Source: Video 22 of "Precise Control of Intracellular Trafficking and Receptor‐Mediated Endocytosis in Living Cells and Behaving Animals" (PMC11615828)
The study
The authors build an inducible dimerization tool that links chosen vesicles to the cytoskeleton on demand, using chemicals or light, and test what this does to vesicle transport.

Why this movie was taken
It belongs to the optogenetic tests, with blue light given to only part of a cell. A COS7 cell co-expresses LAMP1-mCh-Cry2 (red, labels lysosomes) and the microtubule-binding EMTB-YFP-CIBN (not shown in these panels). Cry2 and CIBN bind each other under blue light (488 nm, 1 s on/1 s off). Left: the whole cell in the red channel, with a clock. Middle ('Trajectory'): computed vesicle tracks, coloured apparently by mean speed. Right: four enlarged areas, each with red signal beside its tracks; which are lit or unlit is not stated in the frames seen. The clock runs 0 to 670 s, about 5 s per frame. Light on and off times are not stated. Scale bar probably 10 µm (from the matching figure); inset scale not given.

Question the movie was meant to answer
Does lysosome movement differ before, during and after local blue light, and does any difference depend on position in the cell?

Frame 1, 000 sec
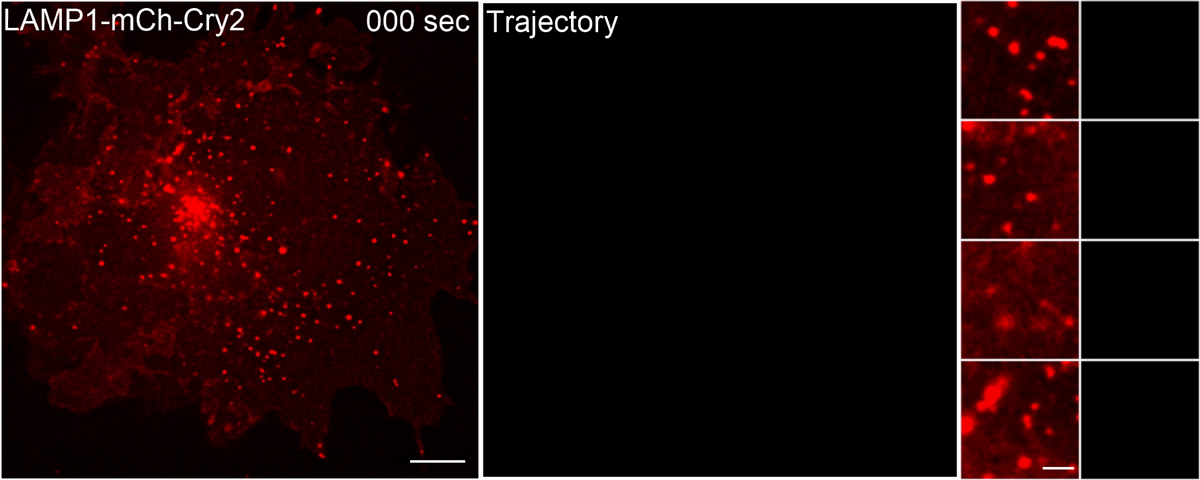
This COS7 cell spreads its lysosomes along a microtubule network, and the experiment asks whether light can tether them to it in one part of the cell. LAMP1 spans the lysosomal membrane, so mCherry marks the organelle while Cry2 presumably faces the cytosol. From other work, kinesins carry lysosomes outward and dynein carries them toward the microtubule-organizing centre, with runs broken by pauses and diffusion. EMTB-CIBN coats the microtubules. Under blue light, Cry2 should bind CIBN and link lysosomes to the lattice through many static bonds that motors would have to drag against; in darkness, Cry2 reverts over minutes and should release them.

At the start, the lysosomes have the usual two-pool layout: a dense cluster, probably beside the nucleus around the organizing centre, and many separate puncta reaching the thin periphery. The enlarged areas sample this unevenly, from discrete puncta to a sparse, dim region and one with a large elongated body, perhaps several lysosomes packed together. Faint signal over the cell and along its ruffled margin suggests some overexpressed LAMP1 lies in the plasma membrane. No tracks exist yet, so speed is unknown, and this distribution alone cannot show whether any lysosome is tethered.

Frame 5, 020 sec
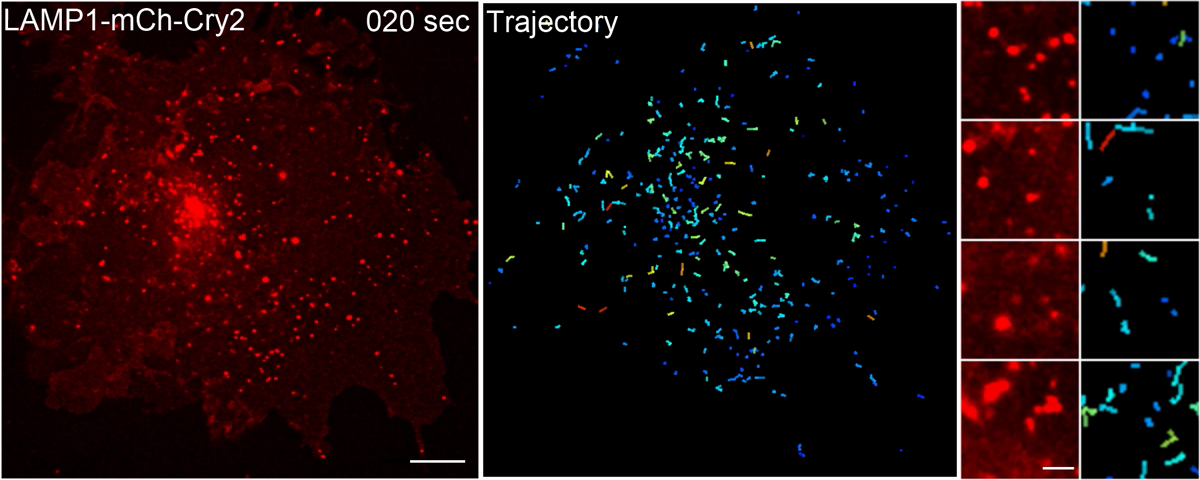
The lysosomes are already moving, most only a little and a few far, the uneven mix expected when short motor-driven runs interrupt long pauses. Within 20 s most tracks stay close to where they began, while scattered lysosomes cover several times more ground in one or two steps. Slow tracks predominate in the thin margin on the side away from the dense cluster, and faster ones lie mostly around the cluster and through the cell's interior. Position therefore matters from the start, so any light effect must be judged against each region's own baseline. Whether light is already on is unknown, but there is no sign of a sudden regional arrest.

In the lowest enlarged area the large body keeps changing outline, and neighbouring puncta gather into a second clump, supporting packed lysosomes rather than one organelle; 5 s sampling cannot separate contact from fusion. One dim spot in the third area sharpens and brightens, probably by moving into focus. Each track keeps its speed code from first appearance, so the code may average in later movement.

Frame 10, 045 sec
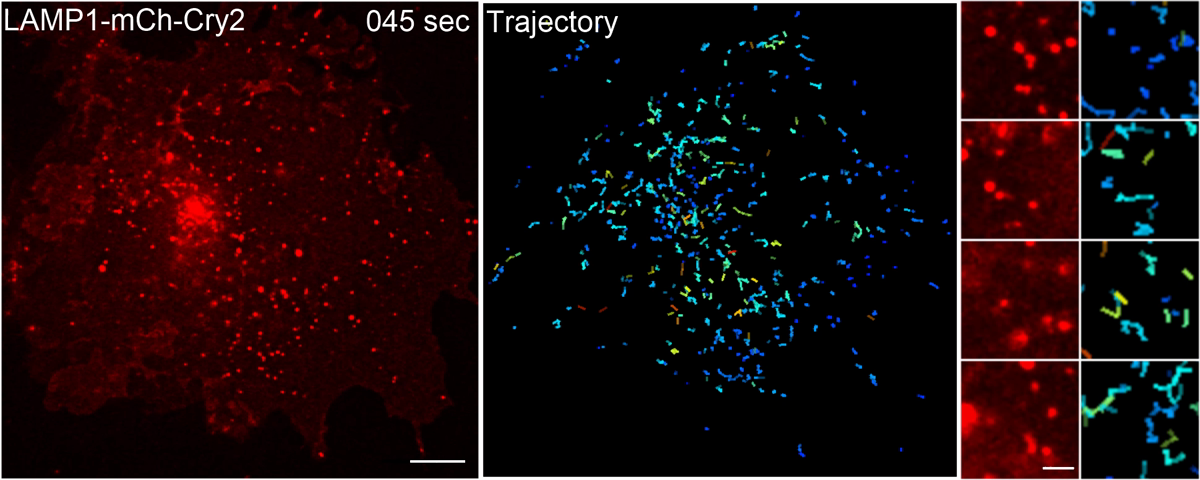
Lysosome transport continues across the cell, with no regional arrest of the kind abrupt tethering would cause. In the lowest enlarged area, both clumps come apart: by 30 s the large body has resolved into separate round lysosomes, some of which regather at the area's edge by 35 s, and the neighbouring group has also dispersed. This supports transient packing, though fission of a joined organelle cannot be excluded at 5 s sampling. Motors pulling individual members along different tracks probably separate them.

In the second area, one lysosome runs straight toward a larger neighbour between 20 and 30 s, then slows beside it, consistent with a motor run ending in a pause or contact. Lysosomes in the third area change direction between steps, and several new, faster tracks appear by 45 s, while the first area stays mostly slow. The overall two-pool layout barely changes, so this local traffic moves few lysosomes between pools. Longer tracks mainly reflect accumulated time, not acceleration.

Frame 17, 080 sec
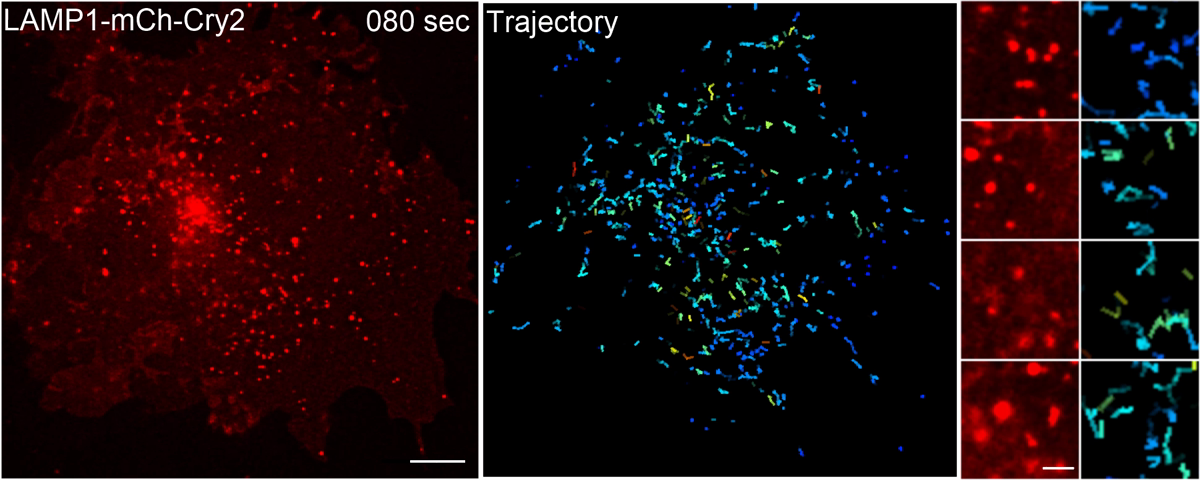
The lysosomes keep reversing and pausing along what are probably microtubule tracks, with no arrest in any region. In the second area, the lysosome that had run up to its larger neighbour touches it at about 50 s, then retreats by 60 s and partly returns by 80 s. That brief contact was not full fusion, and the reversal fits alternating kinesin and dynein activity; content exchange cannot be seen here.

In the third area, three neighbouring lysosomes line up at about 55 s and then disperse, with longer paths bending away from the group. In the lowest area, the regathered body at the edge separates again by 60 s, leaving a large round lysosome farther inside, while an elongated pair or single organelle forms nearby. Crowding is therefore repeatedly assembled and undone.

The first area remains slow, and the cell-wide two-pool layout persists. Ended tracks are fading from the map, so their dimming does not mean lysosomes have slowed.

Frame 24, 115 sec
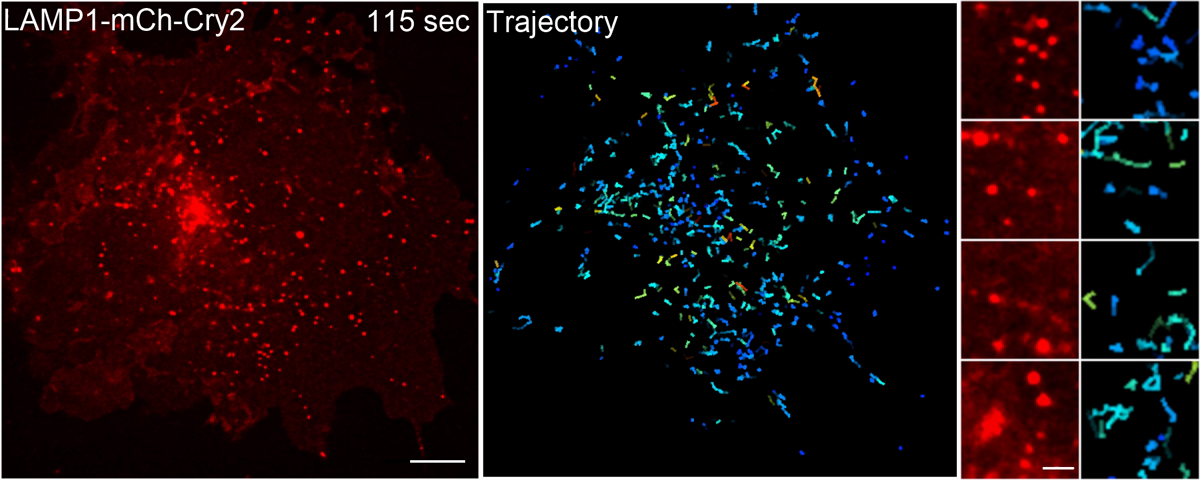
Lysosomes within a few micrometres of each other are behaving independently, some parked while others travel, so a regional brake on transport is still not evident. In the second area, two lysosomes hold nearly still while another runs steadily past them from about 85 to 105 s, probably carried by one motor type along a microtubule. Its path seems to be split into two tracks, so a short track need not mean a short run.

In the lowest area, the large round lysosome rejoins the crowded group by about 90-100 s. A second lysosome drifts inward, shifts sideways and turns back, while a third creeps steadily toward it until they nearly touch at 115 s. That slow, directed approach could reflect weak or opposed motor pulling, though tethering drag would look similar.

The third area's group gathers at 85-90 s and breaks up by 100 s, leaving a stationary lysosome to one side. The first area stays slow, and the two-pool layout is unchanged.

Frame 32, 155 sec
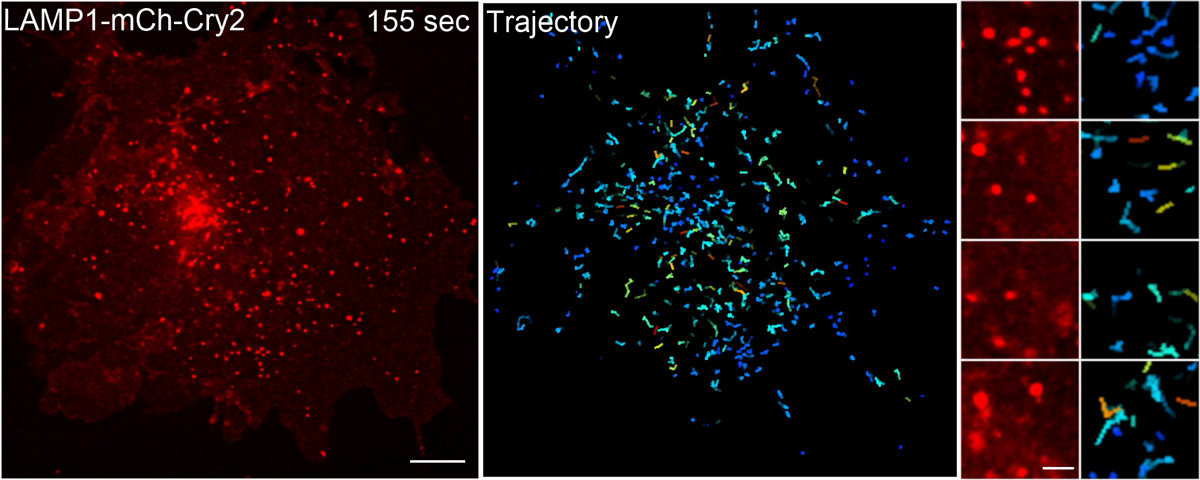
Lysosomes keep alternating between contact and transport, and still no region slows as a whole. In the lowest area, the slow approach ends in contact by 120 s. From 130 s only one main body can be resolved there, and the incoming lysosome's track stops at the junction. That body stretches at 140 s, then is round again. Fusion would explain this, but so would tight docking, or one partner leaving focus. The approach continued right up to contact, which argues against firm immobilization.

The crowded group beside it splits by 130 s, regathers by 140 s and has largely dispersed by 155 s, leaving one prominent round lysosome. A fast, sharply bent track there suggests a motor-driven departure with a change of direction.

In the second area, two lysosomes stay parked while a third leaves its resting place and moves toward them, so a pause can be reversible. A large lysosome appears in the third area at 150 s and is gone by 155 s, while the first area's group stays slow.

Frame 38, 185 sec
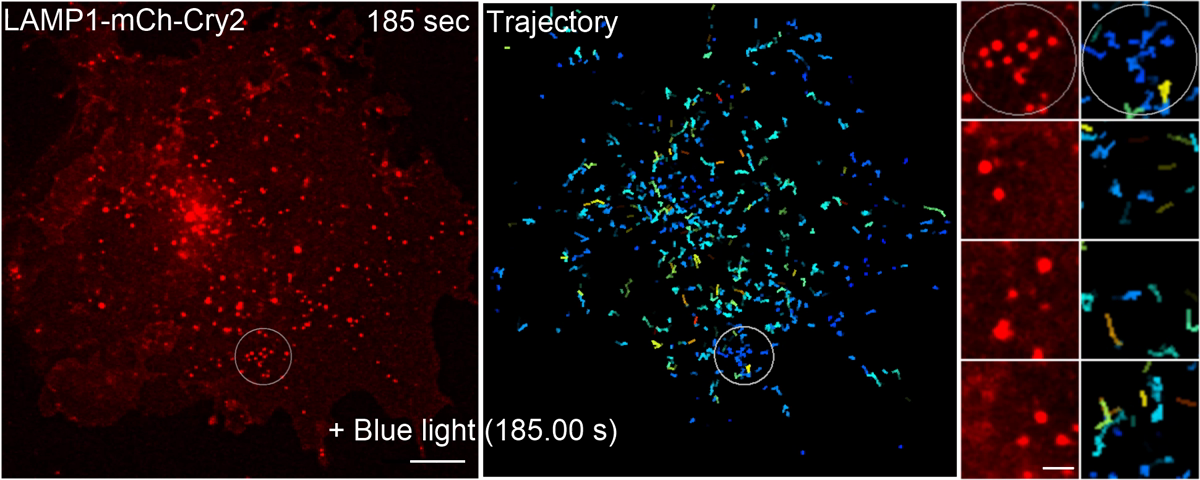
Blue light now reaches one small patch toward the cell margin, so Cry2 on lysosomes there should begin binding microtubule-bound CIBN, which in other cells takes under 10 s (PMC5309899). The circle identifies the first enlarged area as the lit one and the other three as unlit comparisons. The label's 185 s matches the clock, so it most simply marks light onset and makes everything earlier dark baseline. In that baseline, lysosomes in the patch were slower than in the other areas, averaging 0.23 µm per 5 s (taking the scale bar as 10 µm) against about 0.29-0.39, but they kept changing places, and a faster track appeared at the patch's edge by 175-180 s. There is therefore real movement for a tether to remove.

Before the light, one lysosome in the third area ran fast at about 160-165 s. In the second, a lysosome closed on its parked neighbour by 170 s, leaving one elongated body at 175-180 s, consistent with docking or fusion.

At 185 s, large lysosomes appear abruptly in the unlit third area, and the fourth area's parked one is no longer where it sat. The whole cell rearranges in this one step about as much as it usually does in 40-60 s, and the image sharpens, so an acquisition pause with refocusing is likelier than a response to light. Tethering cannot yet be judged.

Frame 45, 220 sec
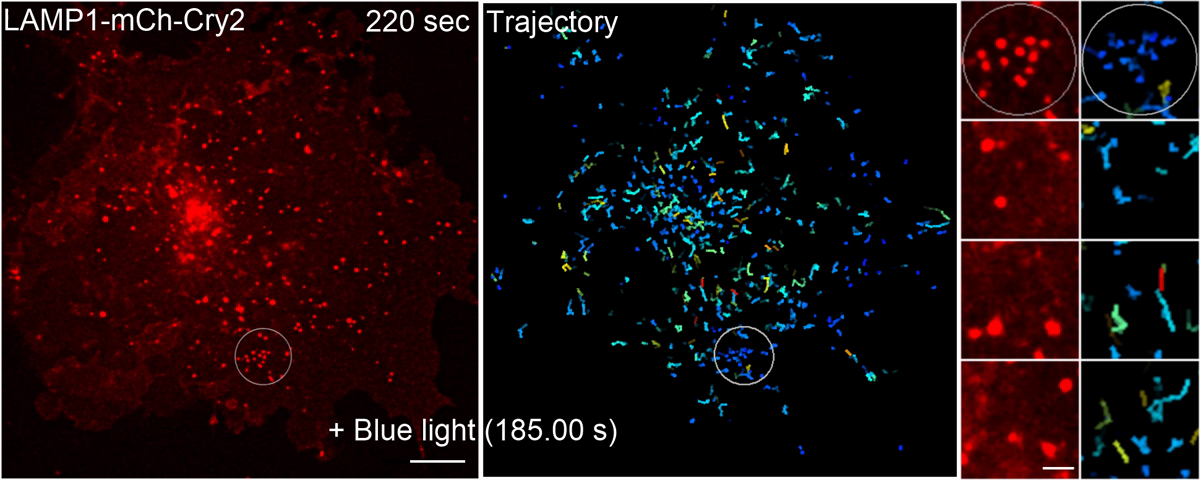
The lit lysosomes are now held nearly in place, as expected if light-bound Cry2-CIBN pairs anchor them to microtubules faster than motors can pull them free. In the first 35 s of light, the group inside the circle keeps nearly the same arrangement, and its mean step falls to about 0.1 µm per 5 s, less than half its own pre-light value. The drop is in place within roughly 10-15 s, which suits fast dimerization. As older, longer tracks fade, short compact ones remain, and no fast run begins in the group's centre. Its members stay separate, so there is no sign of Cry2 self-association pulling them into one clump.

Unlit lysosomes keep travelling, stepping about as far as before, which argues against a cell-wide stall. In the third area, one moves steadily inward until 200 s, and another track extends from about 210 to 220 s, beside a new very fast one. In the fourth, a lysosome moves up and sideways for about 25 s before pausing. The second area still holds a nearly parked lysosome, showing that stillness also occurs without light.

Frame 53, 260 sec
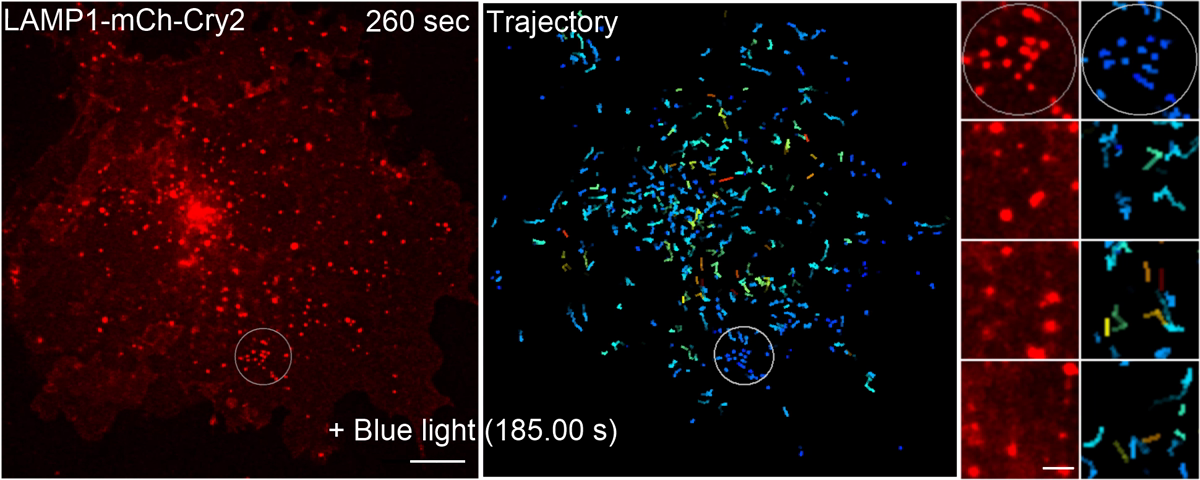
The tether now appears to be holding: after 75 s of light, nearly every lysosome inside the circle moves only a short distance, as expected if Cry2-CIBN bonds re-form along the lattice faster than motors can break them. The last faster track at the circle's edge fades out by 255 s and no comparable one replaces it, leaving compact tracks of uniformly low speed. The group's members shift slightly but stay separate, so this looks like anchoring with some slack.

Unlit lysosomes still have working motors. In the second area, an elongated lysosome enters by 235 s and advances toward a nearly parked neighbour. In the third, a large lysosome runs quickly almost to contact with another by 235 s; by 240 s one of the pair lies well apart, so they probably did not fuse. New fast tracks also begin in the fourth area.

Lysosomes in the unlit thin margin take similarly short steps, so slowness alone does not identify a tether. The margin was just as slow before the light, however, whereas the lit patch slowed when the light came on. The change, not the low speed, is what points to tethering.

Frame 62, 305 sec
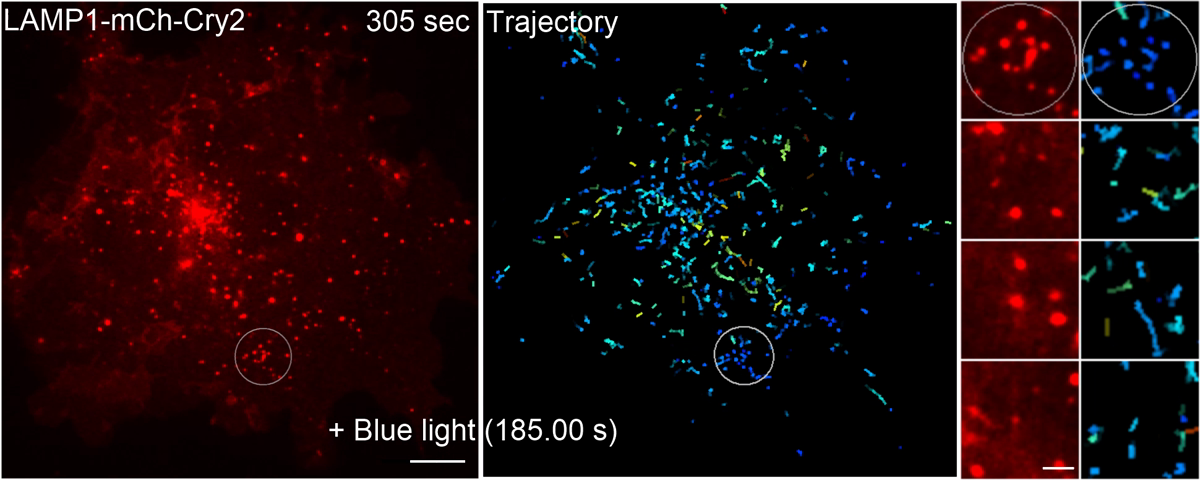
The lit lysosomes stay loosely held 120 s into illumination, consistent with Cry2-CIBN bonds that keep each one near a patch of microtubule without freezing it. Their tracks remain short and slow, yet the members shift enough that several now sit closer together in the group's centre. One faster track appears at the circle's upper edge by about 280 s, perhaps a lysosome with few bonds where the light ends, so anchoring is not absolute there.

The unlit third area shows what free but slow transport looks like: from about 280 s a large lysosome creeps steadily across it, leaving a long path despite its low-speed code. Speed alone therefore cannot identify tethering; the lit group stands out because it is both slow and confined. In the second area, the elongated lysosome leaves its neighbour's side or goes out of focus by 300 s, while that neighbour stays nearly parked. A very fast track in the fourth area confirms that unlit motors still work.

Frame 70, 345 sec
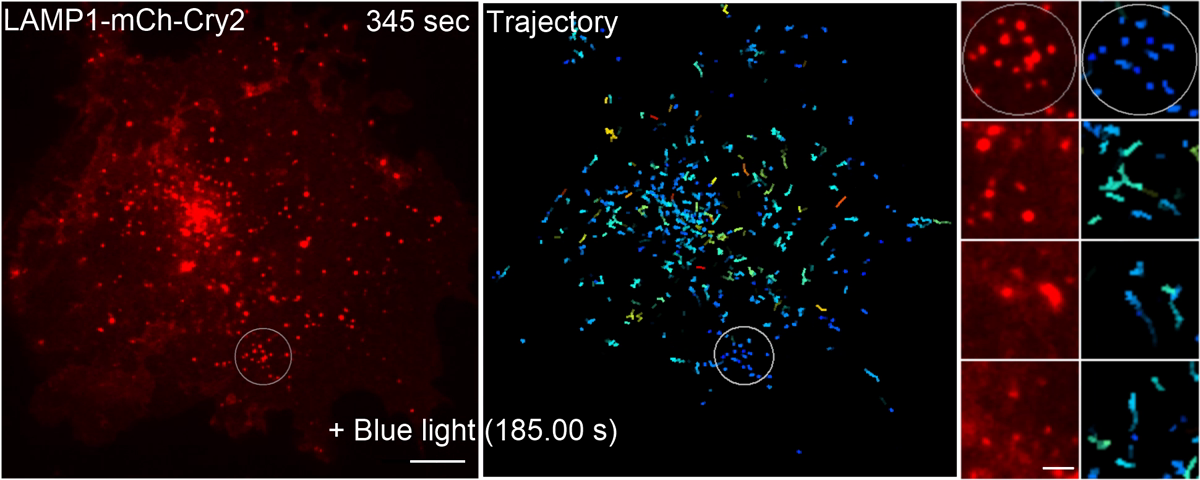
The lit lysosomes remain confined after 160 s of light, with mean steps now under 0.1 µm per 5 s, still fitting Cry2-CIBN bonds that hold each near a patch of microtubule. Every well-placed track inside the circle is short and slow, and the faster one at its upper edge fades out by 345 s. Lysosomes within about 4 µm outside the circle have slowed too, which the rest of the cell has not. Scattered light, or Cry2 carried out on already activated lysosomes, could extend the tethering past the drawn edge.

An unlit lysosome or endosome in the fourth area puts out a thin curved tubule, about 3-4 µm long at 310 s and no longer whole by 315 s. It shows motors, or growing microtubules, still pulling on membrane outside the lit patch.

Unlit lysosomes also keep meeting and dispersing. In the second area, one approaches its parked neighbour until 325 s and is no longer separate at 330 s; an elongated body at 340 s is round by 345 s. Docking or fusion would explain this, as would loss of focus. Nearby, quicker tracks build into a branched pattern, perhaps where microtubules cross. In the third, two lysosomes close up by 320 s into one elongated body that lasts, while the earlier creeping one nearly stops. Pausing therefore occurs without light.

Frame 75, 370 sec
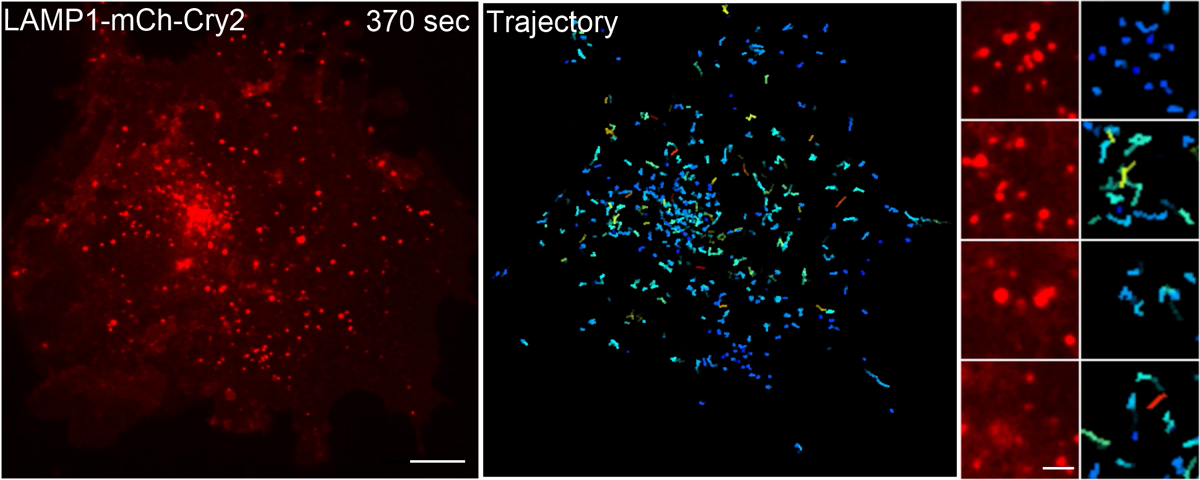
Light delivery to the lit patch has apparently now ended, but its lysosomes are not yet visibly released: their tracks stay compact and slow through 365 s and at 370 s, when the circle and light label are gone. That is expected if existing Cry2-CIBN pairs outlast the light; in other cells, CRY2-CIBN complexes take about 5 min to come apart in darkness (PMC5309899). The light markings were shown from 185 to 365 s, so the patch was lit for about 3 min.

Unlit lysosomes remain mobile. In the second area, one runs from about 355 s, leaving a quick, bending track. In the third, the elongated body resolves into two lobes by 355-365 s, favouring docked lysosomes over complete fusion.

At 370 s, lysosomes change position or prominence abruptly across the cell, as at 185 s, and the image loses sharpness. An acquisition pause or refocus would explain this, so the new very fast track in the fourth area should not be read as a response to light-off.

